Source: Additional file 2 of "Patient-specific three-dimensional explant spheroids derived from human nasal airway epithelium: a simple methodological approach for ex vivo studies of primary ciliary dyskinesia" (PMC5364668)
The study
The authors take nasal brush biopsies from healthy volunteers and from patients with primary ciliary dyskinesia (PCD), incubate the cells and cell sheets in serum-free medium so that they form free-floating spheroids, and assess ciliary beat pattern and frequency by high-speed video, alongside freshly brushed cells from the same person.

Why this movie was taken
It is one of three example recordings of live spheroids (two healthy, one PCD); this one is from a healthy donor. Single panel, interference contrast light microscopy, no fluorescent markers. The paper describes the spheroids as epithelium with the ciliated apical surface facing outward. For analysis, spheroids were held between slide and cover glass, slightly flattened; whether this one was is not stated. Recorded at 83 frames per second; no clock is printed, and some frames in the file are repeats, so exact frame timing is uncertain. The scale bar reads 100 pixel, with no micrometre calibration given.

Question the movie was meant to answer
How do the cilia of a spheroid from a healthy donor behave, and does the spheroid as a whole move?

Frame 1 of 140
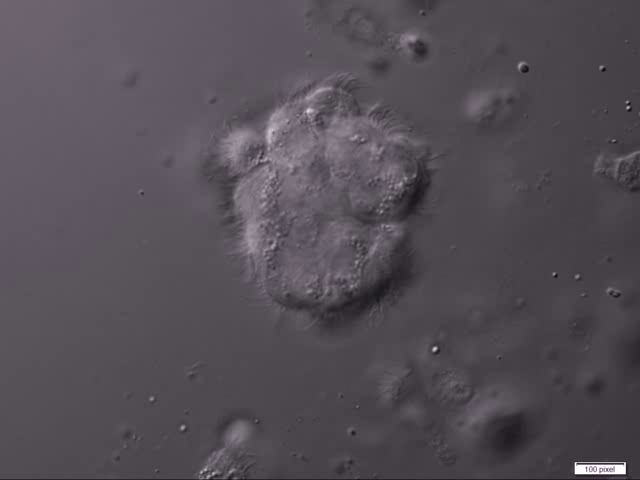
Nasal epithelial cells brushed from a healthy donor have closed into a small spheroid, a sheet whose ciliated apical faces point outward into the medium. The rim supports that polarity: tufts of cilia project from most of the outline, over domed bulges that are probably single cells or small groups of cells. Refractile granules, perhaps secretory granules, lipid droplets or lysosomes, crowd in bands inside several of these bulges; without a marker I can't identify them.

In airway epithelium generally, each multiciliated cell carries a couple of hundred motile cilia. Dynein arms on the axoneme burn ATP to slide neighbouring microtubule doublets, and the sliding is converted into bending, with a stiff effective stroke and a curled recovery stroke. Healthy cilia typically beat around ten times per second, and in the nose this moves mucus. A free spheroid has no wall to push against, so the same force could turn or propel it, unless beat directions cancel or the glass restrains it. PCD mutations commonly damage this machinery, so this donor sets the healthy reference.

At this instant some tufts lean together in curved, parallel arrays, consistent with neighbouring cilia sharing a beat plane, while others stand straighter. A single frame cannot show beating or rotation; the cleft between lobes and the granule bands will serve as landmarks for that.

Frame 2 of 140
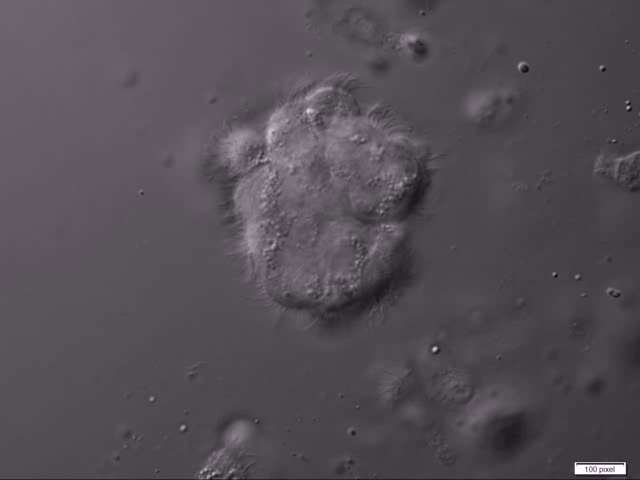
The spheroid shows no detectable change: its ciliary tufts hold the same curved or upright poses, and the cleft and granule bands have not shifted. This does not show that the cilia are still. At the recording rate, a healthy cilium beating about ten times per second would pass through roughly an eighth of its cycle between genuinely consecutive frames, usually enough to alter the pose of at least some tufts. Because all of the tufts match, as do the loose particles and shed cells in the medium, this is probably one of the file's repeated frames. Neither beating nor rotation can be judged from this pair.

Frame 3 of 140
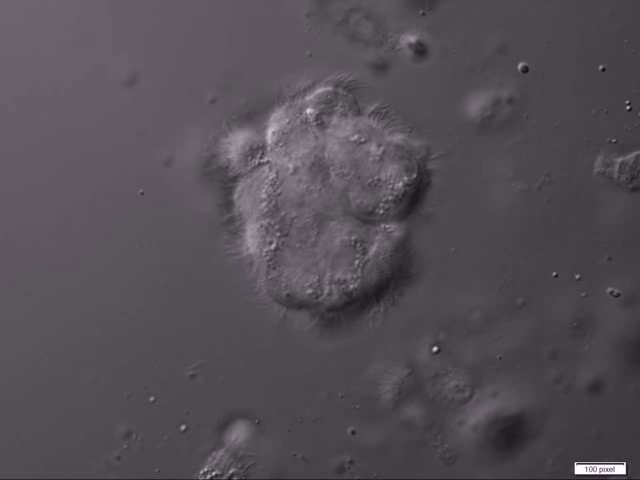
The cilia now show a first, small sign of movement while the cell bodies stay put. In the tuft on the shoulder beside the topmost bulge, the shafts have a slightly different curvature, and the few long cilia on the flank above the cleft have regrouped. The strands along the opposite lower flank also look rearranged. The granule bands and cleft hold their positions, so the spheroid has not carried the tufts along by turning or drifting.

This is what active bending would produce: dynein-driven sliding reshapes the shaft, while its basal body stays anchored in the apical cytoplasm. The changes are small, as expected if this step covers only a fraction of a beat, but its true duration is uncertain. One step cannot separate effective from recovery strokes or give a frequency. Nor can it show whether the spheroid is held by the glass, has balanced ciliary forces, or simply moves too slowly to register yet.

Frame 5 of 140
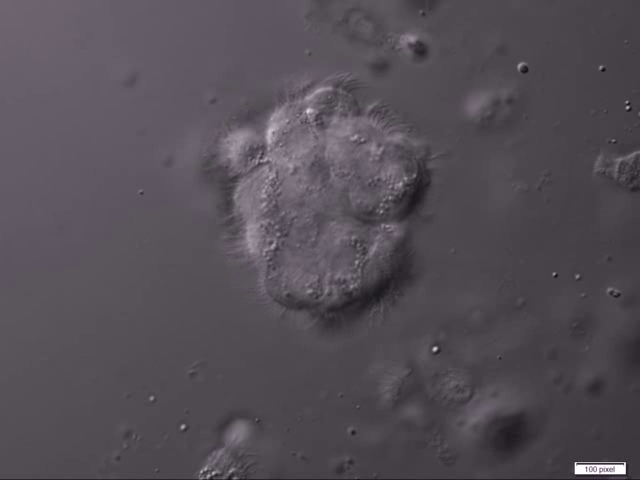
Cilia on separate cells keep changing shape while the epithelium beneath them stays put, which strengthens the reading of active beating. In the shoulder tuft, the crowded, hooked shafts of the last view are now more evenly spaced, like a comb, and can be followed further down the slope. On the lower part of the opposite flank, the long arched shafts that trailed along the cell surface are no longer visible there, and shorter, finer shafts point outward into the medium. The trailing cilia have probably swung out from the surface, although some may have left the plane of focus.

Neighbouring shafts within the shoulder tuft still curve the same way, consistent with a shared beat plane. In airway epithelium, basal body alignment and fluid coupling between cilia favour such local order. Whether tufts on different cells are in phase can't be judged yet, nor can stroke direction or frequency. The granule bands and cleft still hold their places, so no rotation or drift is detectable over this brief interval.

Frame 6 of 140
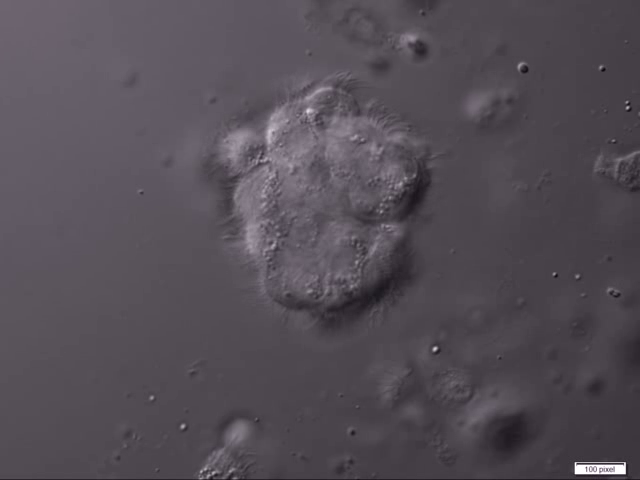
The cilia on the shoulder beside the topmost bulge are changing pose unevenly along the tuft. The hooked shafts nearest the bulge, which stood out as a tall comb, now look shorter and less distinct, while those further down the slope stand out as a parallel, curved row. A phase lag between neighbouring cilia would produce this, and in airway epithelium such lags build metachronal waves through fluid coupling. Here that is only a guess, since shafts swinging out of focus could look the same and one step cannot show a travelling wave.

On the opposite flank, the fine fringe has gathered into a few thicker strands pointing outward. Having looked longer, then finer, and now bolder, these cilia are probably moving back and forth, although no full beat has been followed. The long cilia above the cleft change little, so bending is not equally visible everywhere. The granule bands and cleft remain in place, so the spheroid shows no rotation or drift yet.

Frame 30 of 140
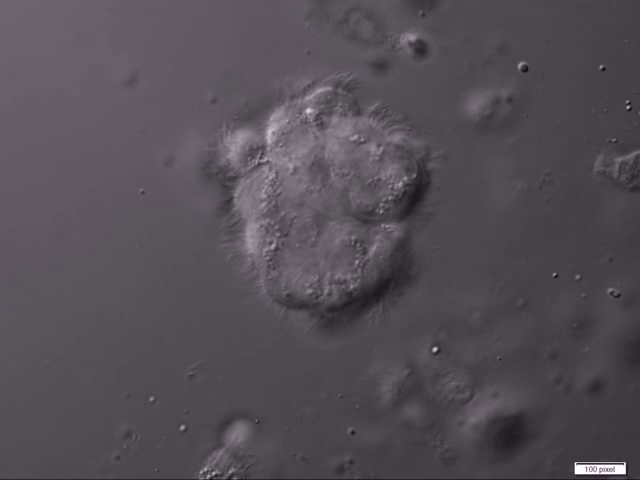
The healthy cilia keep beating, but different tufts run at clearly different rates. The shoulder shafts and those low on the opposite flank repeat about every five frames, giving roughly five cycles since the last view. On the same flank, just below the side lobe, the cilia take about 16 frames and have completed only about one and a half. Each cilium's rate depends on its own dynein activity and local load, so uncoupled cells can beat at different speeds; the cause here isn't visible. The side lobe, hazy before, now carries a crown of separate filaments while its granular base stays put, so its cilia are moving too.

Not every tuft takes part equally: the swept tuft on the crest of the topmost bulge and a few long shafts at the spheroid's base keep nearly the same pose.

The cleft and granule bands have neither turned nor drifted. Nominally this is only about 0.3 s, so slow rotation is not excluded. Opposing forces from outward-facing tufts may cancel, or the glass may hold the spheroid; these frames cannot separate the two.

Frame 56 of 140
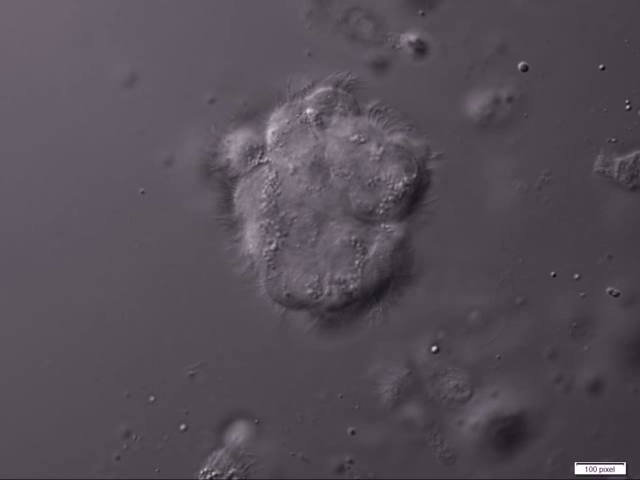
The healthy cilia keep beating in the same places, and the epithelium beneath them is unchanged. The shoulder tuft still forms a hooked, parallel comb curved the same way. The beat plane there is probably stable, as expected when basal bodies stay anchored and aligned in the apical cytoplasm. The side lobe's crown is less distinct and the strands beyond the shoulder are bolder, but such differences fall within the beat and do not show a change in activity.

The medium may be responding: several loose particles off the flank near the cleft have shifted slightly in a shared direction, toward the spheroid, while those on the far side barely moved. Ciliary flow could do this. Independent Brownian motion fits the shared direction less well, but background flow is possible.

The cleft and granule bands still show no rotation or drift, so any propulsion is balanced, resisted by the glass, or too slow to detect over nominally 0.3 s more.

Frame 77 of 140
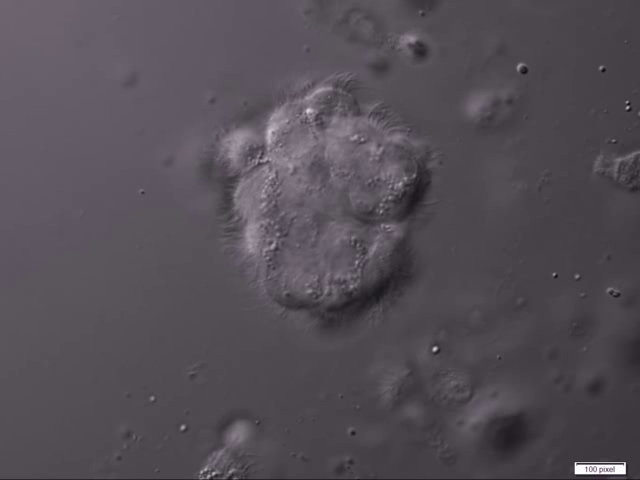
The healthy epithelium holds a steady state: its cilia keep beating from the same cells while the spheroid stays put. The shoulder comb still hooks the same way, and the fringe opposite the cleft shows more distinct, swept strands. The strands beyond the shoulder are fainter, but differences of this size fall within a beat. Repeated return to the same curvature fits dynein-driven bending about anchored basal bodies. The swept tuft on the crest of the topmost bulge, although in focus, still hardly changes pose, so activity is uneven over the surface.

The medium beyond the flank near the cleft has reversed its motion: particles spread over a wide area there have edged away from the spheroid together. Such a shared, reversing movement is a slow sway of the fluid rather than a sustained current or independent Brownian motion of each particle. Cilia could drive it, but so could a background flow in the chamber. A speck above the topmost bulge moved further outward.

The cleft and granule bands still show no rotation or drift over nominally another 0.25 s, so active beating here produces no detectable movement of the whole spheroid.

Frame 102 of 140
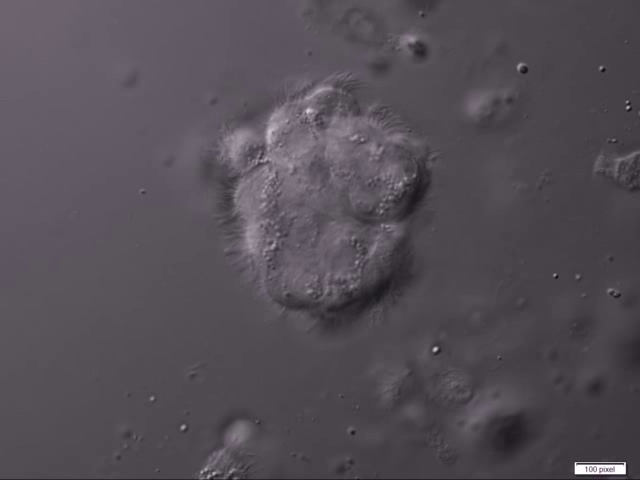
The healthy epithelium is still in its steady state, with cilia beating on the same cells and no visible loss of activity. In the shoulder tuft, the shafts go from a tall comb beside the topmost bulge to longer curved rows spread down the slope, then to the shorter, compact tuft seen now. All of them hook the same way. That ordered sweep over immobile cell bodies fits dynein-driven bending in a shared beat plane. It is also compatible with a phase lag along the tuft, but focus could contribute, so a metachronal wave remains a guess.

The speck above the topmost bulge has come back toward the spheroid, reversing its earlier outward step. This argues against a steady outward current there and leaves local stirring or Brownian motion.

The cleft and granule bands show no detectable rotation or drift over nominally another 0.3 s. The beating is therefore not turning the spheroid measurably, whether its forces cancel or the glass restrains it.

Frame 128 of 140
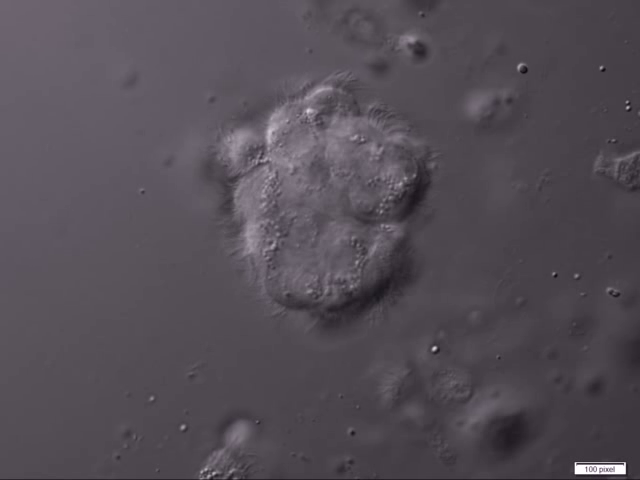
The healthy epithelium remains in its beating state, with no active tuft visibly lost. Over about five frames, the shoulder cilia go from a raised, hooked comb beside the topmost bulge, through a lower pose with rows spread down the slope, and back to a similar raised comb. That rapid return supports repeated dynein-driven bending about anchored basal bodies. The repeated frames leave the beat frequency uncertain, and the two strokes still can't be told apart.

The medium moves with the cilia in at least one place. Specks beyond the lower flank, and a shed ciliated fragment beside them, bob very slightly at the same rhythm as the lower flank's cilia, so beating is probably shaking the fluid there; the fragment's own cilia could be the source. Particles off the flank near the cleft have again swayed together slightly toward the spheroid, while the speck above the topmost bulge is slightly further out. None of this is a sustained current.

The cleft and granule bands show no net rotation or drift across nominally 1.5 s of the movie. Cilia are clearly active without visibly moving the whole spheroid, through balanced forces, restraint by the glass, or both; very slow rotation remains possible.

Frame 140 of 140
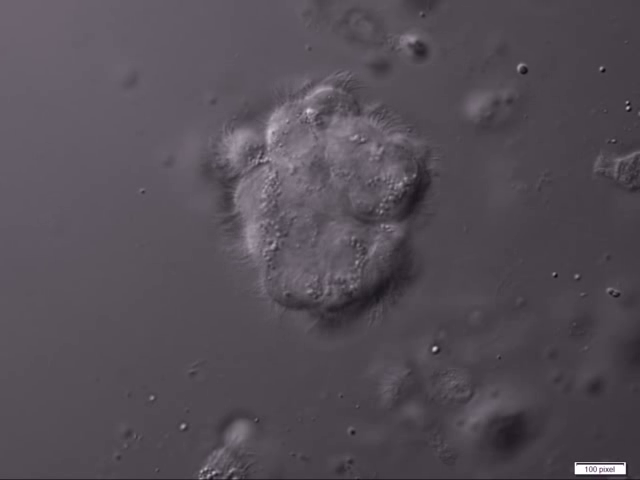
The healthy epithelium ends the movie as it began, with cilia bending on several faces over cell bodies that do not move. In the shoulder tuft, the raised hooked comb spreads into longer curved rows down the slope, then settles into a lower, finer row, always hooked the same way. The side lobe's crown resolves again into separate filaments, while the bold strands on the opposite flank become a thinner fringe. Dynein-driven bending about anchored basal bodies explains these recurring poses.

Activity is not uniform, however: the swept tuft on the topmost bulge's crest and a few long shafts at the base have kept nearly the same pose throughout. Many PCD defects leave cilia immobile or stiff, but local quiet areas do not by themselves suggest PCD; healthy nasal brushings also contain edges with dyskinetic or static cilia (PMC7545929).

The cleft and granule bands keep their positions through nominally 1.7 s, so the beating produces no detectable rotation or drift. Particles near the cleft barely shift, giving no evidence of a strong sustained current in this plane. Opposed beat directions, restraint by the glass, or both could hold the spheroid still; slower turning would need a longer recording.

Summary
Brushed nasal cells have closed into a spheroid with cilia facing the medium. In airway epithelium, axonemal dyneins bend each cilium about a basal body anchored in the apical cytoplasm, so the hairs can sweep while the cell stays still, as seen here. Bending first appears at frame 3, when the shoulder cilia change curvature, and it continues to frame 140 (nominally 1.7 s). Tufts run at different rates. Cilia on the flank just below the side lobe repeat about every 16 frames, some nine cycles in all, as the kymograph shows; those on the shoulder and low on that same flank repeat about every five. At 83 file frames per second that would be about 5 and 16-17 beats per second. Every third frame is a repeat, and if repeats added no recording time the faster tufts would reach about 25, well above published nasal means of 10-13 (PMC7545929), so the time base is not secure. The swept tuft on the topmost bulge and a few shafts at the base hardly change pose. The cleft and granule bands hold their positions. Nearby particles sway and reverse, without a sustained current.

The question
The movie answers the question partly. It clearly shows healthy cilia beating repeatedly on several faces of the spheroid: compare the shoulder, flank and side lobe in frames 1, 5, 30, 102 and 140. It also shows uneven activity, with some in-focus cilia nearly still. In the companion PCD recording (outer dynein arm deficiency), the tufts examined still flicker, but none shows a comparably clear rhythm. The whole spheroid neither turns nor drifts detectably from frame 1 to frame 140 (less than about 0.1 degree), whereas the healthy spheroid in the other companion recording visibly turns. The movie does not give a secure frequency, full stroke pattern or coordination between cells, and nominally 1.7 s is too short to exclude slow rotation. Whether forces cancel or glass restrains the spheroid remains open.

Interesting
1. On one flank, slow-beating cilia sit next to cilia beating about three times faster. The cells may be poorly coupled, or differ in health, load or signalling; coarse sampling could also disguise a faster beat as a slow one. Within the fast zone the phase shifts steadily away from the side lobe. A metachronal wave could do this, as could single shafts sweeping past each point. The rate difference in the file is fairly certain, its cause is not. Duplicate-free, faster recordings with tracing of single cilia would separate these.

2. Particles move back and forth without evident sustained transport, but not at random. Specks beyond the lower flank bob at the rhythm of its cilia, and those near the cleft sway together much more slowly. The first points to ciliary stirring, by the spheroid or by a shed ciliated fragment nearby; the second could be chamber flow. Tufts beating in conflicting directions might only stir the fluid. Tracking beads close to the tufts for longer, then staining basal feet for polarity, would test this.

3. Refractile granules crowd in bands within several lobes. They could be secretory granules, lysosomes or lipid droplets, perhaps reflecting cell type or stress after brushing. The banding is clear, its identity unknown. Staining for MUC5AC, LAMP1 and neutral lipid at successive culture ages would help.

